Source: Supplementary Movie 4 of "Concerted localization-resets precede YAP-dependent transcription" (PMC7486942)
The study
The authors use CRISPR to tag the cell's own YAP, a transcriptional regulator that shuttles between nucleus and cytoplasm, with eGFP in human breast epithelial MCF10A cells. They follow its location in living cells under different signaling conditions.

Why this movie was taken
To compare YAP localization over time when upstream kinase signaling is altered. Grey signal is YAP-eGFP in all three panels. Left: untreated MCF10A. Middle (+HRas): HRas-transformed MCF10A cells. Right (+PP1): MCF10A in complete medium with the Src kinase inhibitor PP1 (1 µM in the text and figure legend; the methods list 10 µM). The paper says YAP is excluded from nucleoli, so these are dark within nuclei. Magenta dotted outlines in the left panel appear to mark nuclei of a chosen cell and are drawn on afterwards. Live fluorescence imaging, 73 frames, about 15 min apart; printed clock runs 0 to 1080 min. Scale bar 20 µm.

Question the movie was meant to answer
How does the distribution of YAP between nucleus and cytoplasm behave over time in individual cells, and does it differ among the three conditions?

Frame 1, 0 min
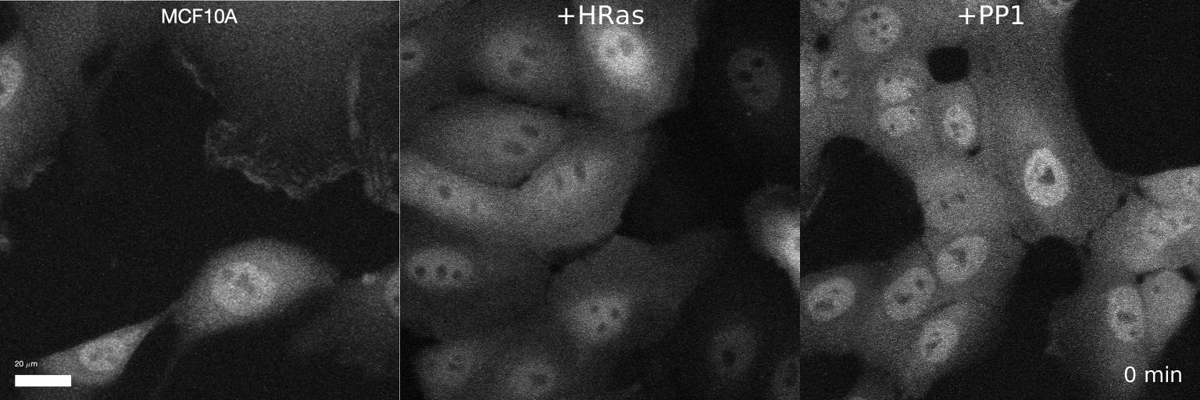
YAP is a transcriptional co-activator that continually shuttles through nuclear pores, so each cell's nuclear-to-cytoplasmic balance reflects import, export and retention. From other work, LATS kinases phosphorylate YAP and favour its cytoplasmic retention through 14-3-3, while unphosphorylated YAP can bind TEAD on DNA. Src-family kinases promote YAP activity, partly by restraining LATS [PMC6378979] and partly by phosphorylating YAP itself [PMC4683097]. Spreading and crowding also feed in through actin and adhesions. Because the tag is on the cell's own YAP, the experiment can ask whether this balance holds steady or fluctuates in single cells, and whether oncogenic Ras or Src inhibition shifts it.

At the start, YAP occupies both compartments in all three conditions, with nucleoli excluding it. The untreated cells are sparse: two show modest nuclear enrichment, while a broadly spread neighbour extends a ruffled lamella into free space, its dimness probably reflecting thinness. HRas cells vary: some in the tighter upper group hold only slightly more YAP in the nucleus than in the cytoplasm, while flatter and dimmer cells have nuclei roughly 1.6–1.8 times as bright. PP1-treated cells, packed in an epithelial sheet with gaps, mostly keep nuclei about 1.5 times brighter than cytoplasm, one strikingly so. Src inhibition has therefore not emptied these nuclei, but differing density and unknown treatment time limit comparison.

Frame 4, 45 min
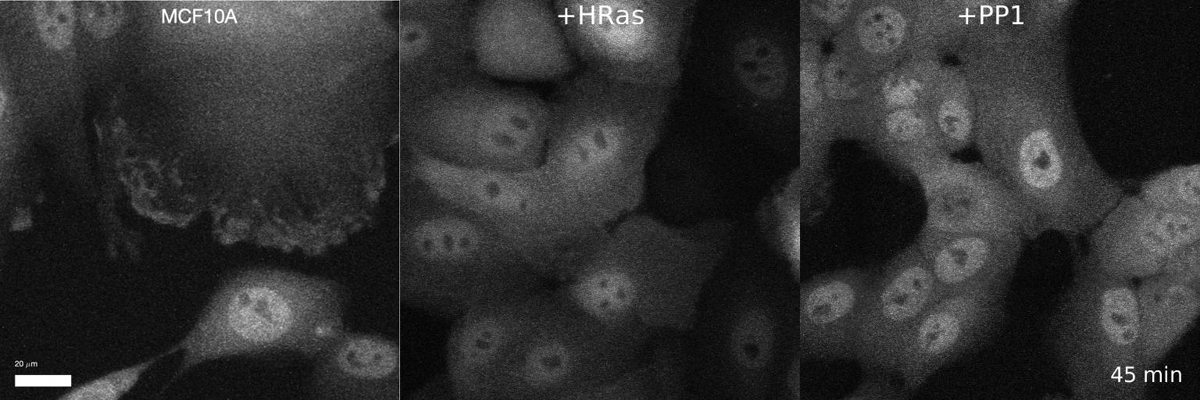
An HRas cell near the top of its group has apparently entered mitosis. It rounds up while its nucleoli are still visible, and by 45 min nucleus and nucleoli have vanished into an even YAP signal. Nuclear envelope breakdown would do this, since it removes the barrier that import and export work across, so this uniformity says little about Hippo or Src signalling. Division itself is not yet visible.

Another HRas cell, at the free edge, shows a clearer nucleus against dimmer cytoplasm, perhaps from added nuclear YAP or from flattening of the cell. Its neighbours still vary from near balance to clear enrichment.

The untreated spread cell's ruffled lamella moves roughly 20 µm, but about half of this is field drift shared by separate cells; the remaining 10 µm or so is probably actin-driven protrusion. The cell below keeps modest nuclear enrichment as it changes shape. PP1 cells nearly close a small gap in their sheet, so they can still move, and their nuclei stay brighter than cytoplasm. Outside mitosis, then, the balance largely persists so far in all three conditions.

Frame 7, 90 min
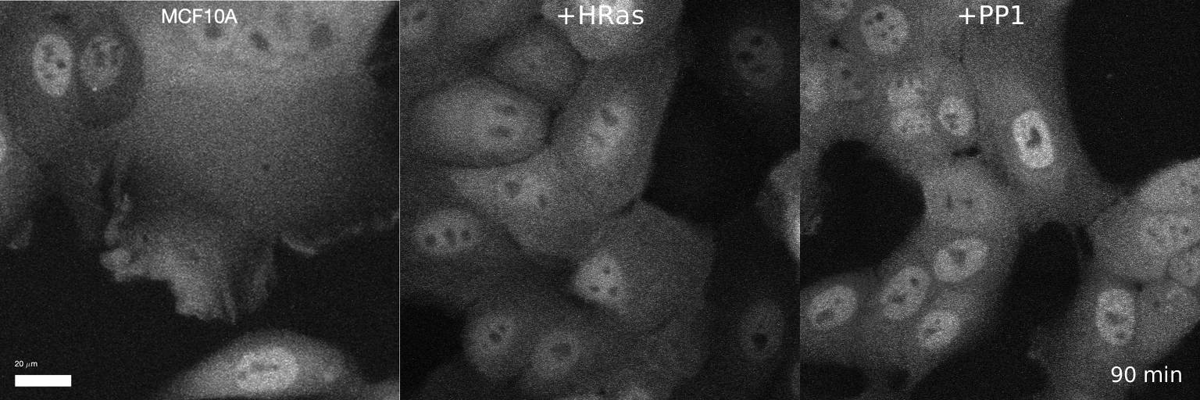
The HRas cell that entered mitosis has probably divided. It stays uniform in YAP at 60 min, then is abruptly much smaller at 75 min, as cytokinesis would leave it, although I cannot identify the sister. By 90 min it has spread somewhat, and a faint nucleus may be re-forming. A closed envelope should let import and export rebuild a gradient, but none is clear yet. The HRas cell at the free edge keeps its nuclear enrichment.

The untreated spread cell remodels its ruffled front into two lobes, then one main protrusion, probably as actin assembly becomes concentrated locally. Separated cells in this condition still shift together, so much of its displacement is field drift. Several clustered nuclei, now partly in view within it, show dark nucleoli but little YAP enrichment, whereas one neighbour has a clearly brighter nucleus.

PP1 cells barely change: the most enriched nucleus stays bright, about 1.65 times its cytoplasm, beside a nearly balanced neighbour, so differences between individual cells persist for at least 45 min.

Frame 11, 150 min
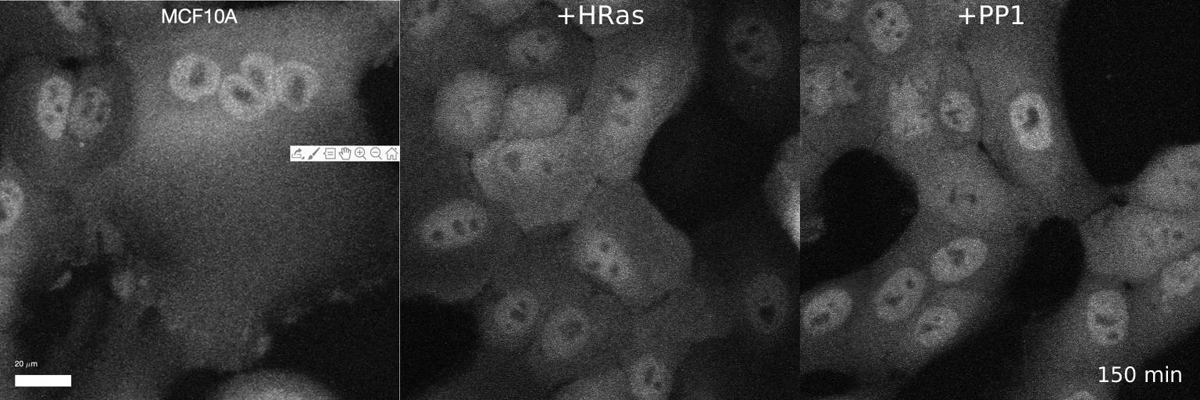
A second HRas cell goes through mitosis, this time with both daughters in view. Its nucleoli are visible at 90 min, YAP is uniform by 105, the cell is compact at 120, and two daughters are present by 135. Its brightening probably reflects rounding that thickens the cell rather than new YAP. By 150 min the daughters are flattening, with no clear nuclear enrichment yet. The presumed daughter of the earlier division shows a nucleus by 105 min and distinct nucleoli with modest enrichment by about 120, so its YAP gradient returns within roughly 30–45 min, consistent with a resealed envelope restoring transport and retention.

The spread untreated cell contains about four clustered nuclei with no boundaries visible between them, so it is probably multinucleate. Their similar, modest YAP enrichment fits a shared cytoplasm. Field drift brought them into view, though the cell's lobes do remodel.

Interphase balances also begin to shift. In one of two adjoining HRas nuclei, YAP falls from about 1.4 to 1.2 times its surroundings, and the strikingly enriched PP1 nucleus slips to about 1.5. Most other nuclei hold their level.

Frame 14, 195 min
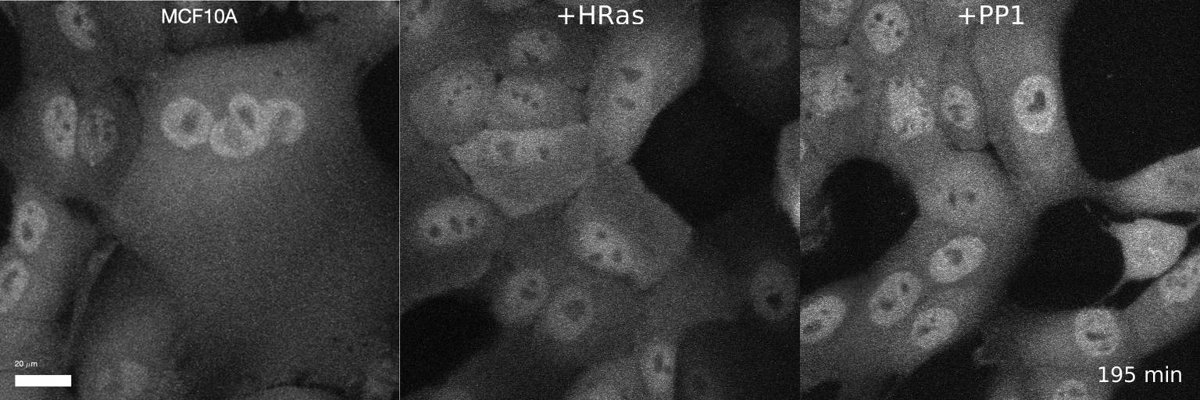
A PP1-treated cell now appears to enter mitosis, so Src inhibition at this dose has not stopped all cycling. Its nucleoli are visible at 165 min; by 180 it has contracted, lost any distinct nucleus and brightened, with thin strands, probably retraction fibres, still tethering it. Its withdrawal widens the adjoining gap. Rounding probably concentrates existing YAP per area; detachment or early death remains possible until it divides.

The most enriched PP1 nucleus, at the sheet's free edge, now dims to about 1.3 times its cytoplasm while that cytoplasm brightens slightly. Such opposite changes would fit net export or weaker nuclear retention, although thickening of the cytoplasm could contribute.

The HRas daughters regain recognisable nuclei: nucleoli emerge from 165 min, several small ones per nucleus by 195, as expected when nucleoli reassemble. YAP enrichment stays weak about an hour after the daughters appeared, so rebuilding the envelope need not restore a strong gradient.

The multinucleate untreated cell is migrating: its nuclei outpace neighbouring cells by very roughly 8 µm, its ragged flank smooths and its front spreads beyond view. Its nuclei remain similarly enriched, and most other interphase cells keep their earlier balance.

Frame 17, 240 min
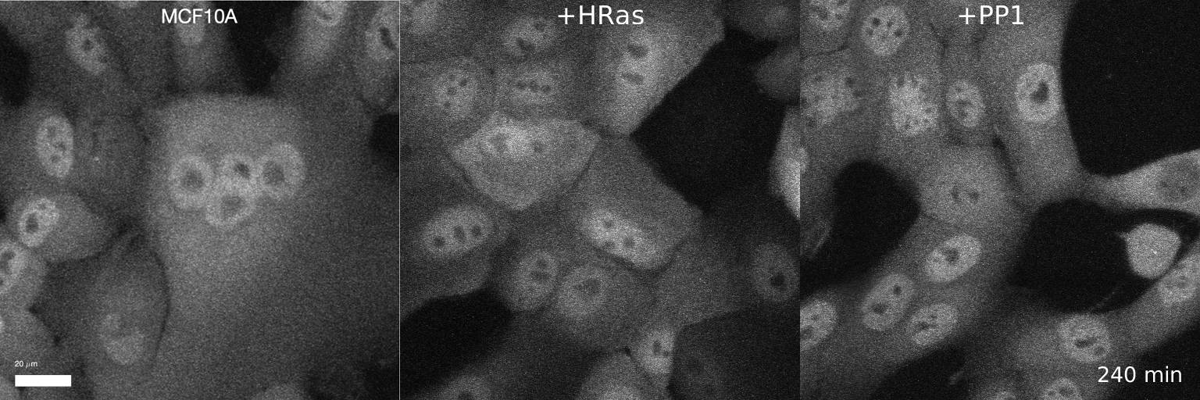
The multinucleate untreated cell is hauling its whole body forward: after allowing for field drift, its rear edge and four nuclei move together by very roughly 10 µm, and the nuclei repack from a row into a tighter cluster. All four stay modestly YAP-enriched, so migration and nuclear rearrangement have not emptied them.

A nearby untreated cell behaves differently. Its nucleus fades steadily until it barely stands out, while the nucleus beside it stays bright. This may be net loss of nuclear YAP in one cell, although a nucleus slipping out of focus or approaching mitosis would look similar.

A dim HRas cell at the free edge divides. Its nucleoli fade by 195 min, YAP is even by 210 as it rounds, and two daughters are present by 240. The PP1-treated cell, by contrast, rounds further and sheds most of its tethers, yet remains single about an hour after its nucleus vanished. A slow or arrested mitosis, or detachment, is now more plausible.

The free-edge PP1 nucleus keeps losing contrast, to about 1.2 times its cytoplasm. HRas daughters keep clear nucleoli but only weak enrichment, while most other HRas and PP1 nuclei change little.

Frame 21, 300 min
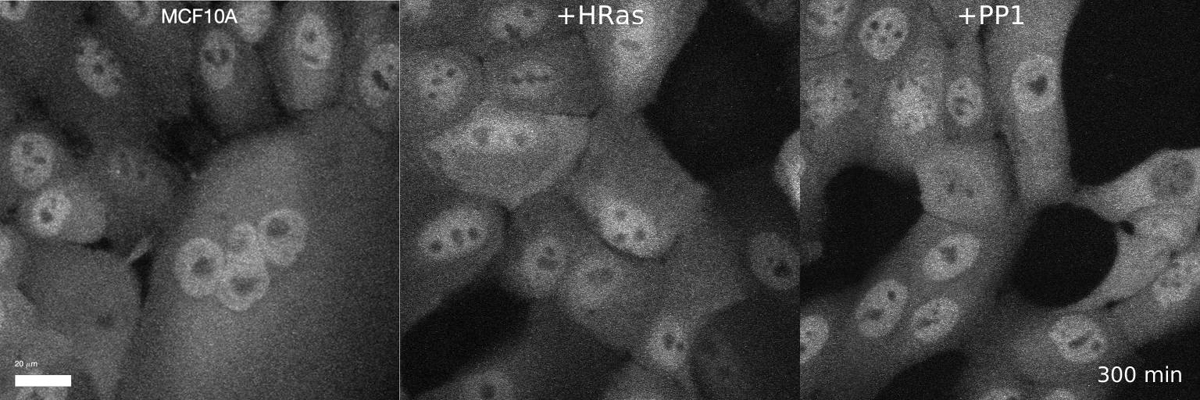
The PP1-treated cell is leaving mitosis rather than dying. By 255 min it has thrown out thick, ragged protrusions, and by 300 min it has flattened back against its neighbours, where a faint boundary suggests two cells. It probably divided between 240 and 255 min, though I cannot see a clean cleavage. No strong nuclear YAP enrichment is evident there yet.

Two untreated cells now show YAP balance without division. In the cell that faded earlier, small dark nucleoli remain in a nucleus that barely stands out, which argues against mitotic entry. Below it, another cell's faint nuclear enrichment disappears by about 270 min, leaving only a nucleolus-like dark patch. Increased export or reduced nuclear retention could do this, but so could a focus change.

The multinucleate cell advances by very roughly 20 µm after allowing for drift, opening a gap behind it; its nuclei remain enriched. Most HRas and other PP1 cells hold their earlier balance.

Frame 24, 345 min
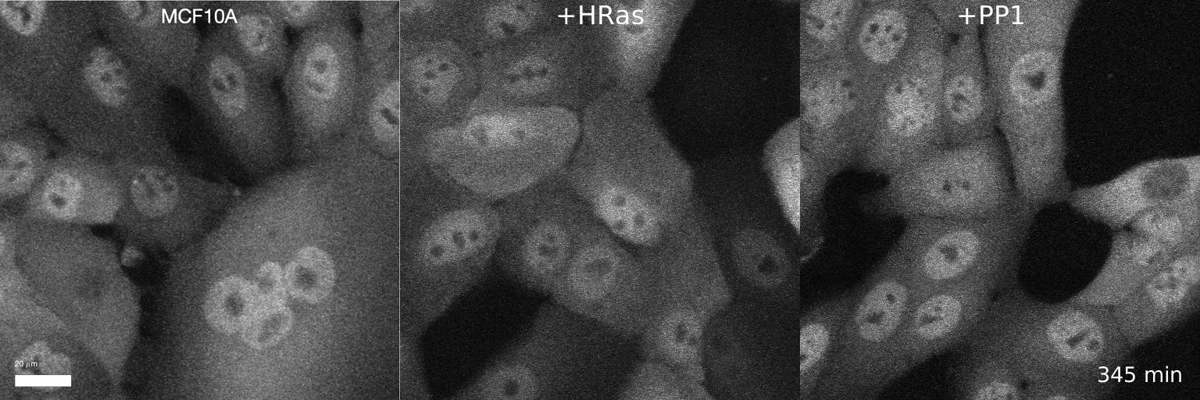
Nuclear YAP in one untreated cell now appears to rise again. The nucleus that had nearly vanished reappears stepwise from 315 min, and by 345 min it stands modestly above a dim cytoplasm with well-defined nucleoli, while the cell stretches a pointed end toward the gap left by the multinucleate cell. Spreading could relieve LATS and favour import or TEAD retention, but a flattening cytoplasm or a nucleus returning to focus would look similar. The cell below stays balanced, so these neighbours do not change in step.

A nearly balanced PP1-treated cell pushes roughly 15 µm into a gap, mostly after 315 min, without clear nuclear gain, so protrusion alone need not shift YAP. Beside the recent division, one PP1 nucleus is dimmer than its cytoplasm throughout, while a neighbouring nucleus becomes more distinct, probably rebuilding its gradient.

One HRas cell rounds its outline but keeps its nucleus and nucleoli. The multinucleate cell moves on with all four nuclei still enriched.

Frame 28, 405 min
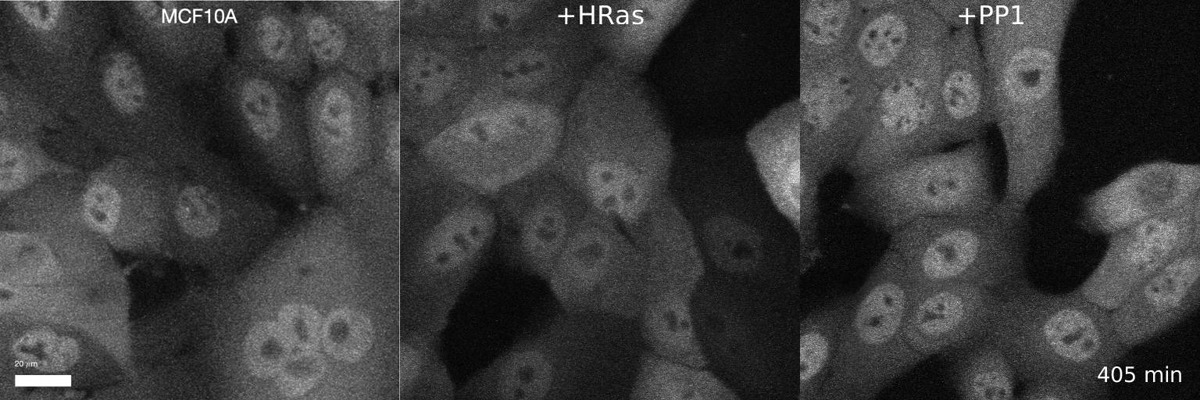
PP1-treated cells rearrange their edges while holding their individual YAP balances. A pointed process that had bridged a gap still touches the opposite cell at 360 min and has let go by 375, then shortens, opening the gap to free space. Adhesion loss under contractile tension could do this. Its cell's nucleus remains dimmer than its cytoplasm. The nearly balanced cell that pushed into a gap retreats from its tall neighbour; its nucleus is perhaps slightly clearer, while that neighbour's keeps the modest enrichment left after its earlier decline.

The HRas cell that rounded its outline now spreads and dims with nucleoli intact, so it was not entering mitosis. Beside it, a bright nucleus becomes broader and less distinct from its cytoplasm, perhaps through lost retention or export, though nuclear flattening or refocusing would also fit.

In the untreated panel, the recovered nucleus becomes somewhat more enriched over the next hour, which makes brief focus flicker less likely. The multinucleate cell advances perhaps 5–10 µm beyond field drift while its nuclei repack, still similarly enriched.

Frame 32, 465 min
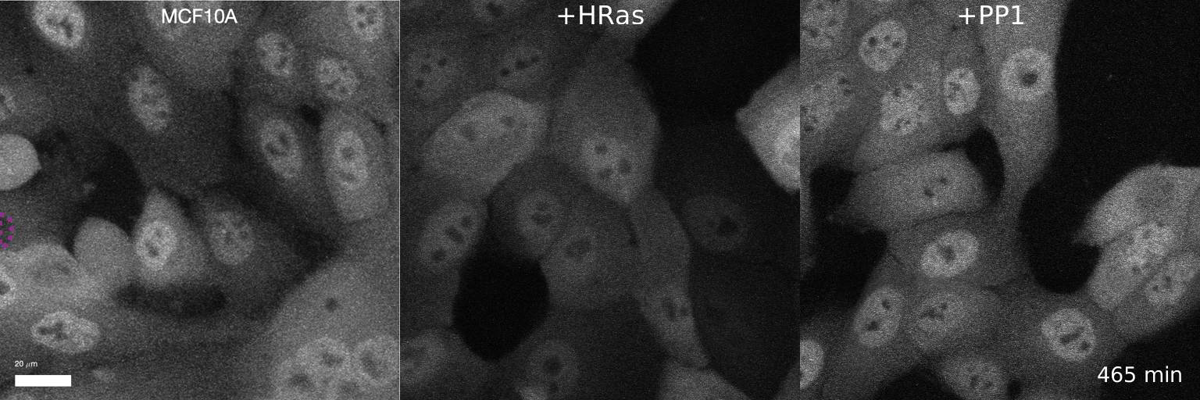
An untreated cell abruptly gives up its spread shape. It is the cell whose nuclear YAP enrichment vanished by about 270 min. Still broad at 420 min, it is a smooth spindle by 435, draws in its upper end by 450, and is a compact dome by 465. Its nucleolus-like patch is lost and YAP looks even throughout, so mitotic rounding with envelope breakdown is plausible. Tail retraction under actomyosin tension would also shorten it, and no division is visible. Its brightening probably reflects thickening.

Its neighbour loses support on that side as a gap opens, contracting from spread to pear-shaped within about 30 minutes. That cell's nucleus stays clearly enriched although its cytoplasm brightens, so losing spread area did not quickly expel YAP. The recovered nucleus beyond it keeps its modest enrichment. The multinucleate cell's displacement is now mostly field drift.

HRas cells round out a gap and PP1 cells reshape their edges, while most nuclei in both hold their earlier balance.

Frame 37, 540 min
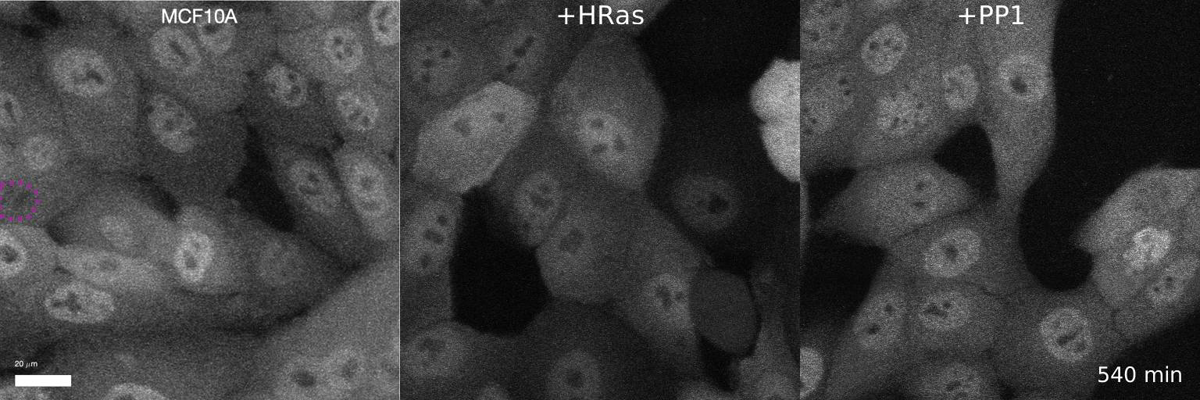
Untreated cells are rebuilding nuclear YAP as they leave apparent mitosis. The dome-shaped cell stays even until 480 min, shrinks abruptly by 495, probably after dividing, and flattens from 510, when a small nucleus appears. By 540 that nucleus is modestly YAP-enriched but lacks clear nucleoli, as expected if transport resumes before nucleoli mature. Its sister is not identifiable. Another rounded cell abuts a second rounded body at 480, probably its sister, and after spreading also shows a small enriched nucleus by about 525. These gradients reappear within roughly 30–45 min, while adjoining interphase nuclei keep their balances. The outlined nucleus, drifting into view beside them, is an exception: at 525–540 it is slightly dimmer than its cytoplasm.

A bright HRas cell rounds by 510 and forms two daughters by 525, with YAP still even at 540. A dim HRas neighbour contracts into an even oval, perhaps entering mitosis or simply detaching.

PP1 balances mostly persist, though one mottled nucleus becomes more distinct, through nuclear accumulation or refocusing.

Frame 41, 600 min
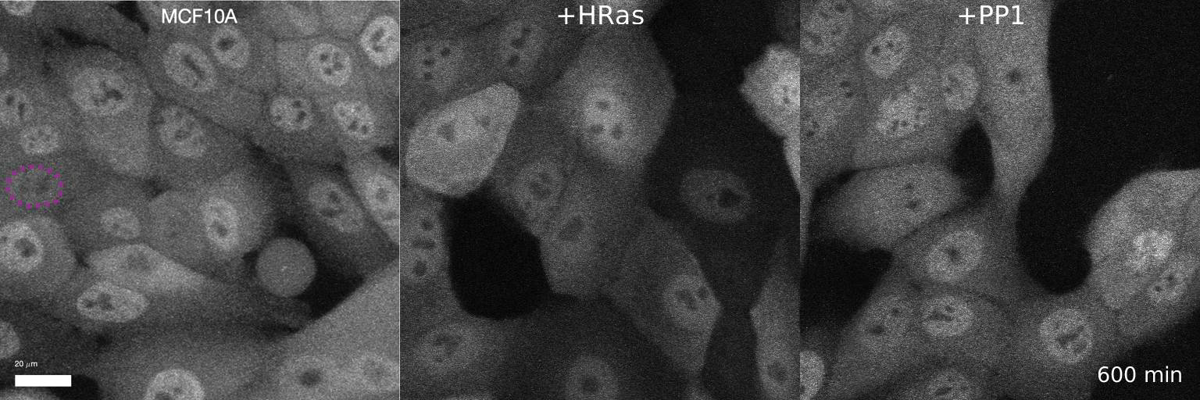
The dim HRas cell that had become an even oval was in mitosis. By 555 min two adjoining rounded bodies replace it, and from 570 both flatten, narrowing where they meet. No distinct nucleus has returned by 600, so YAP has not yet rebuilt a visible gradient.

An untreated cell beside a brightly enriched nucleus now probably enters mitosis. Its faint nucleus is lost as it contracts by 570, and by 600 it is a smooth sphere with uniform YAP. Envelope breakdown would explain this, though division is not yet visible. Its neighbour keeps its nuclear enrichment, while other untreated cells spread thin margins into an adjacent gap. The outlined nucleus, dimmer than its cytoplasm at 540, draws about level by 585–600.

In PP1, the free-edge cell loses the nuclear contrast left from its earlier decline, mainly between 570 and 600, leaving a dark nucleolus in an otherwise even cell. Export or reduced retention would continue that trend; early mitosis or a local focus change could also explain it. Most other PP1 nuclei remain enriched, though several are slightly less so.

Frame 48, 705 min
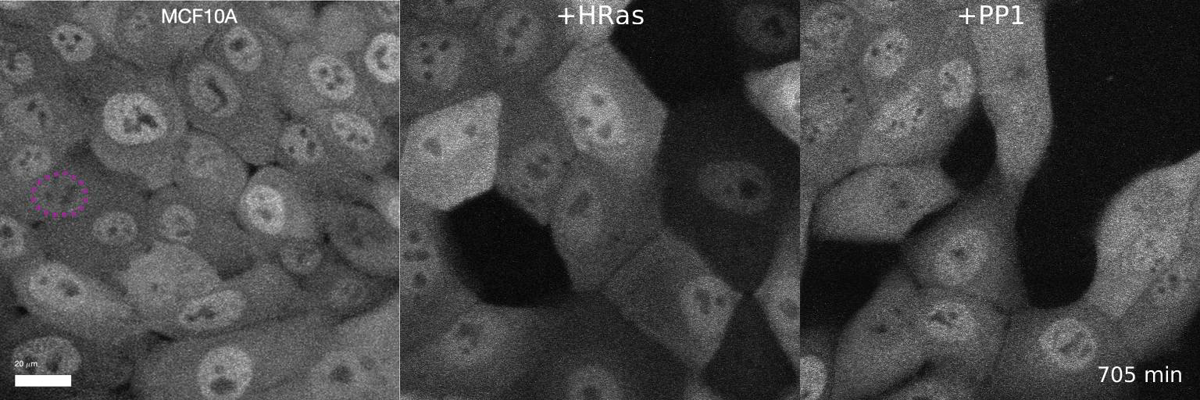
The outlined untreated nucleus shows YAP balance swinging within interphase. Level with its cytoplasm at about 600 min, it becomes clearly dimmer, about 0.75–0.8 of it, by 660–675, then draws level again by 705, without rounding or dividing. A nucleus darker than its surroundings is hard to get from defocus alone, so net export or lost retention, then its reversal, is likely.

Nearby cells complete divisions as the sheet closes. The sphere was mitotic: two daughters are present by 615, flatten across the gap by 630, and regain small, modestly enriched nuclei by about 660–675. Beside them, a second cell contracts by 630 and gives lobed, apparently paired daughters by 660, without clear nuclei at 705. One nucleus bordering the filled gap fades from about 630, while a strongly enriched neighbour stays bright and a large nucleus farther off brightens, so crowding cannot act on all alike.

In PP1, the free-edge cell stays nearly even without rounding, making early mitosis unlikely. A bright nucleus across the open space fades by about 630, and another below the sheet's gap fades until mainly its nucleoli mark it. Most HRas nuclei change little.

